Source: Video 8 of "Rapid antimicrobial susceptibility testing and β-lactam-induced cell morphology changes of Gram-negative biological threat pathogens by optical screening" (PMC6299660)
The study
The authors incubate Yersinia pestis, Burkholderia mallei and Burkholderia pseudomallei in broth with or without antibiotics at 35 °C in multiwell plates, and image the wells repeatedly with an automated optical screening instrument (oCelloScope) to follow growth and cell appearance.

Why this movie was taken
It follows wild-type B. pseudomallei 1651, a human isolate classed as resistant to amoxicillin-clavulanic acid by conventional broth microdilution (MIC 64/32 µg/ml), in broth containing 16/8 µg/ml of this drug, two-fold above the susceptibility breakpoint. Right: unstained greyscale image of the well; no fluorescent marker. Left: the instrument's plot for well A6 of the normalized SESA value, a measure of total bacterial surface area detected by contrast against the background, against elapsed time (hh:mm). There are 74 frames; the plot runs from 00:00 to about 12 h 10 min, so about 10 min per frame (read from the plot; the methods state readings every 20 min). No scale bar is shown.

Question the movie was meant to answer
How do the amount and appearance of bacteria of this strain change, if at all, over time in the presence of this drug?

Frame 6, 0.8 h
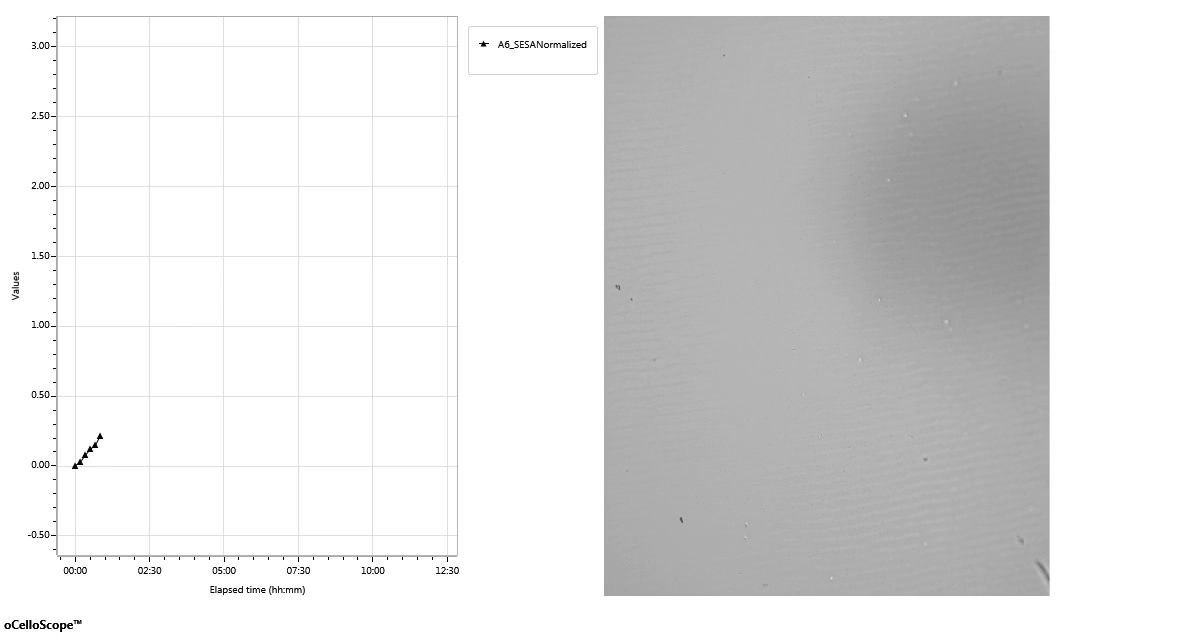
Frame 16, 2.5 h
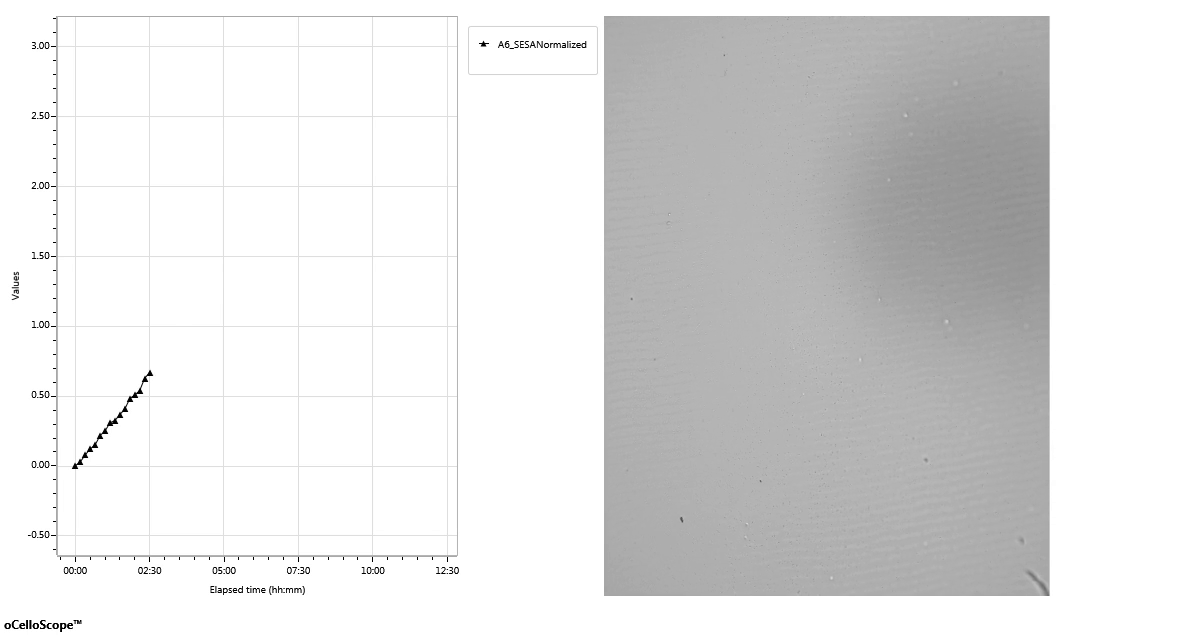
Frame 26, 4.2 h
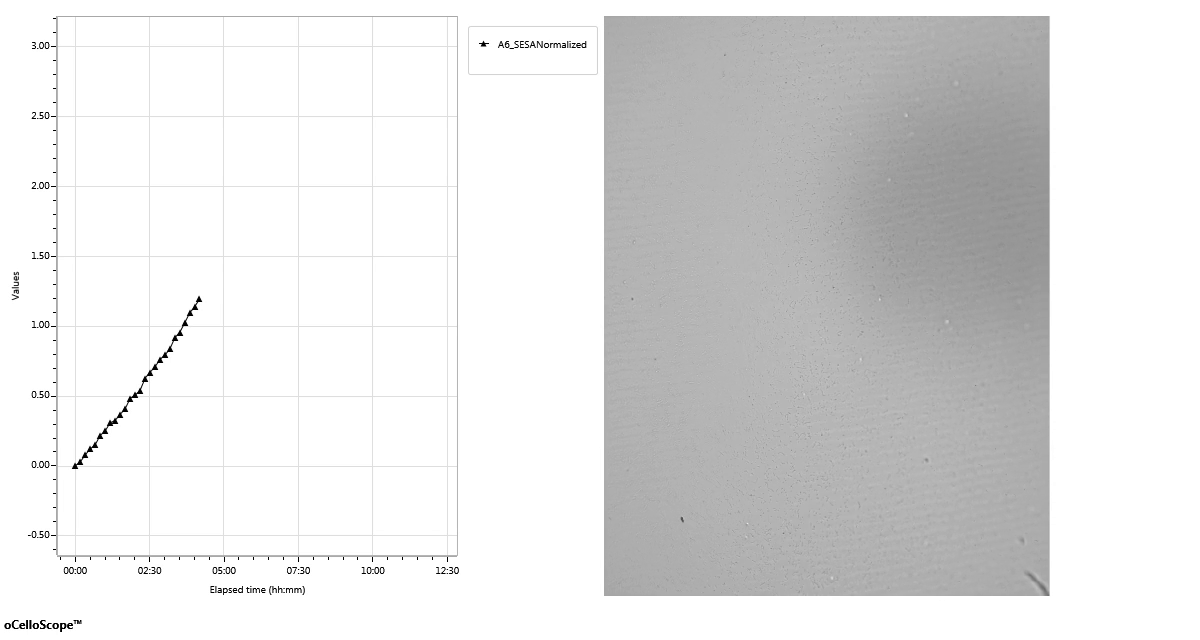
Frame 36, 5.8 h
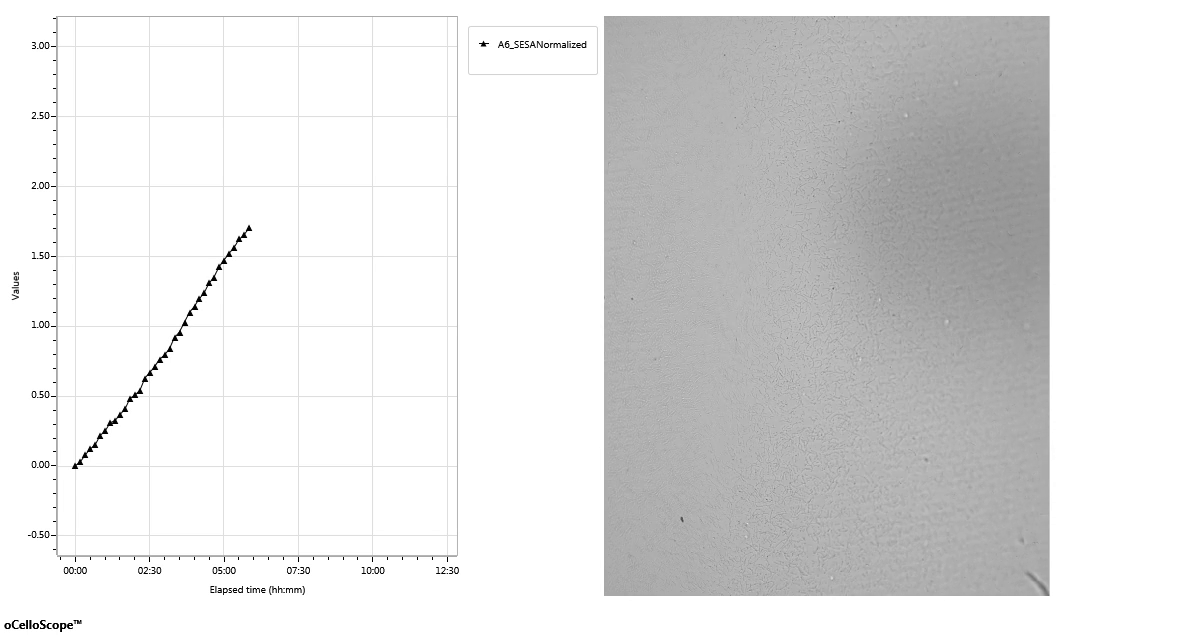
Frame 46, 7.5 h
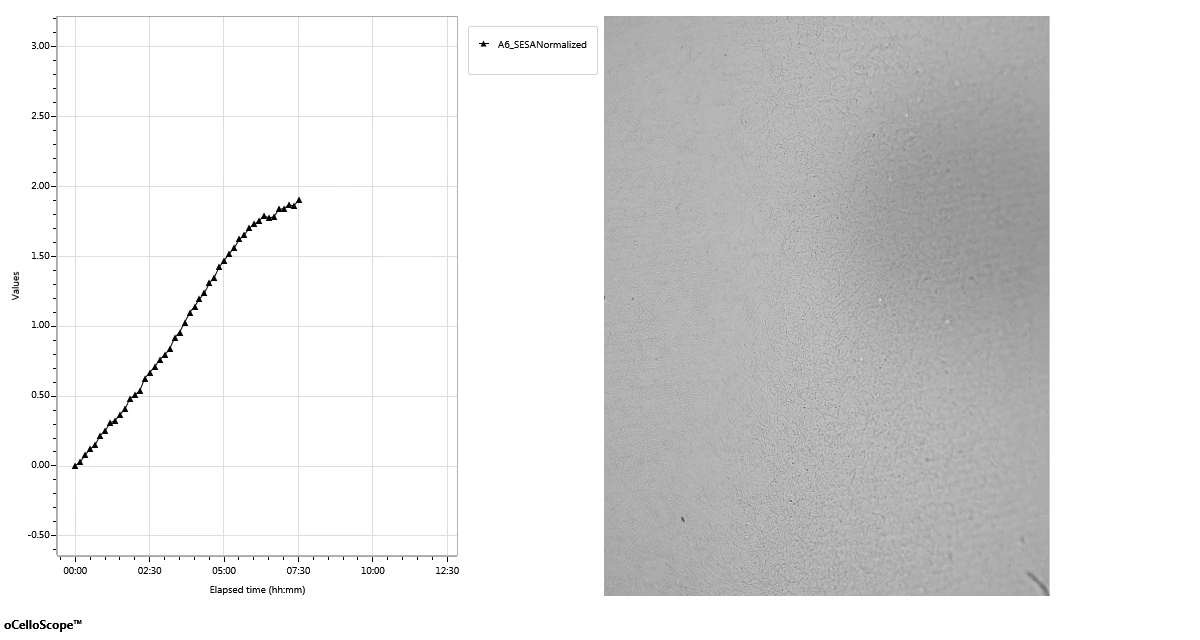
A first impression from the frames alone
Cells of a resistant strain grow in the drug but change from compact grains to a filament mesh. By the notes' measurements, compact grains at 2.5 h become bent rods by 4.2 h and crossing threads by 5.8 h. SESA rises without a dip from about 0.67 to 1.70. The same study's untreated well has far fewer long cells, even when equally crowded. Growth and division therefore separate at a dose four-fold below the MIC. The likely cause is partial inhibition of septal PBP3 with side-wall synthesis preserved. Unseparated chains of cells would look the same. The delay before lengthening may reflect the few generations needed for missed divisions to show. Filamentation by beta-lactams is well known, so the interest lies in resistance measured as surface growth hiding a clear drug effect.

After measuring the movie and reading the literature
Drug-resistant bacteria stretch into filaments while still growing
In one well, a melioidosis bacterium that resists the drug in its broth keeps increasing in amount but changes from dots to threads after about four and a half hours, an effect the authors already reported and later measured, and there are hints that this video and its sister may carry swapped drug labels.

What cannot be settled comes first. One treated well was filmed, nothing is stained, and no movie tests PBP3 or cell viability; septation block is therefore inferred. Which drug is in this well is also open.

Burkholderia pseudomallei 1651 tolerates amoxicillin-clavulanic acid up to 64/32 ug/ml. In the movie labelled 16/8 ug/ml, the sharp strip holds only 2-pixel grains until about 3.5 h. From frame 28, about 4.5 h, curved threads appear, crossing into a mesh by 5.8 h. Long objects exceed a random scatter of early grains at equal coverage in 19 of 20 tile-frames, against 0 of 16 in the untreated well of the same strain; slight blurring does not change this. At frame 26 there is no significant excess, so the reader's onset is slightly early. Against: at threshold 12 only 2 of 5 frames pass, the less sharp neighbouring strip gives 2 of 5, and after frame 40 crowding makes the test uninformative. The measure also reacts to clumps, being positive in 4 of 4 frames of untreated ATCC 23343, so the thread shape rests on the images. Surface area climbs from 0.66 to 1.70 without a dip, and object number about elevenfold, so division is probably impaired rather than abolished.

The finding is ordinary and already told. The source paper reports short filaments of 1651 in 16/8 AMC in early log phase, citing this video, and says filaments are detected as growth. The same laboratory later measured about 20% of Bp1651 cells at 15 um or more after 4 h in this dose, against 95% at or under 5 um without drug, with short cells returning later (PMC7364477). Only the onset in this one well is additional.

A caution concerns the label. In ATCC 23343, columns 1, 3 and 6 hold no drug, AMC 16/8 and CAZ 16; both treated 1651 wells are labelled the other way, C3 CAZ and A6 AMC. The published CAZ curve, digitised by eye, fits A6 (rms 0.07) better than C3 (0.12), and threads in C3 are sparse, 5 of 20 tile-frames. Against a swap, C3 fits better at 2-4 h, Fig. 4e could not be matched, and the later paper finds similar filament fractions in the two drugs at 4 h. I put a swap near 55%, unproven; the remaining movies could not be opened. Beta-lactam filamentation of this strain holds either way; the drug should not be taken from this movie alone. Score low.

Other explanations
1. Drug labels of Videos 7 and 8 are swapped (A6 is CAZ, C3 is AMC): about 55%, inferred, unproven. Decisive test not possible: no plate map is published and further movies were refused. For: columns 1, 3 and 6 are no drug, AMC 16/8 and CAZ 16 in 3 of 3 ATCC wells seen (E1, E3, F6), but the two treated 1651 wells are labelled the other way (C3 CAZ, A6 AMC). Published 1651 CAZ curve, digitised by eye, fits A6 (rms 0.07; 0.04 from 5 h) better than C3 (0.12; 0.14). The text's persistent CAZ and early AMC filaments suit A6 and C3 respectively. Against: C3 fits better at 2-4 h; the curve is a triplicate mean; Fig. 4e could not be matched to either movie; AMC and CAZ filament fractions at 4 h are similar in PMC7364477 (about 20 and 16 of 100), so strength of filamentation does not identify the drug, and its longest cells are in CAZ. Filamentation stands either way.
2. Unseparated chains or clumps: about 7%. The measure cannot exclude them (ATCC untreated 4 of 4 positive); smooth curved outlines, and no clumping in untreated 1651, argue against.
3. Crowding alone: excluded for frames 28-36 in the sharp strip at thresholds 6-10; not excluded at threshold 12 after frame 30, or after frame 40.
4. Focus or sharpening: about 3%; blur control 5 of 5 against 0 of 4.
5. Settling or inoculum: could raise counts, cannot make curved threads.

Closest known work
PMC6299660 (source, opened): same strain, drug, dose and movie; reports the filaments in words. PMC7364477 (passages opened, same laboratory, 2020): nearest independent measurement; same strain and dose; filament fraction at 4 h, loss at stationary phase, dose series; states surface area cannot separate elongation from division. Left as new: only the frame-by-frame onset (about 4.5 h) in one well, and the possible label swap, which is a record-keeping point. PMC4632676 (passages opened): oCelloScope filamentation in E. coli including an ESBL strain, filamentation read falsely as growth; different species. PMC4669406 (not opened, abstract only): Bp1651 genome, multidrug-resistant.

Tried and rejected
Coverage null after frame 40: saturates. Threshold 12: loses most of the excess after frame 28. Strip x640-700: null invalid because early dust is large. Same crop in C1 was out of focus; its own sharp strip was used instead. Using the length measure alone as a filament detector: rejected, because untreated clumping ATCC is positive in 4 of 4 frames. Matching Fig. 4e to 8-h frames by eye: inconclusive. Sixth movie for the column layout: refused. Search for sub-MIC filamentation in beta-lactamase producers: nothing closer than PMC7364477.

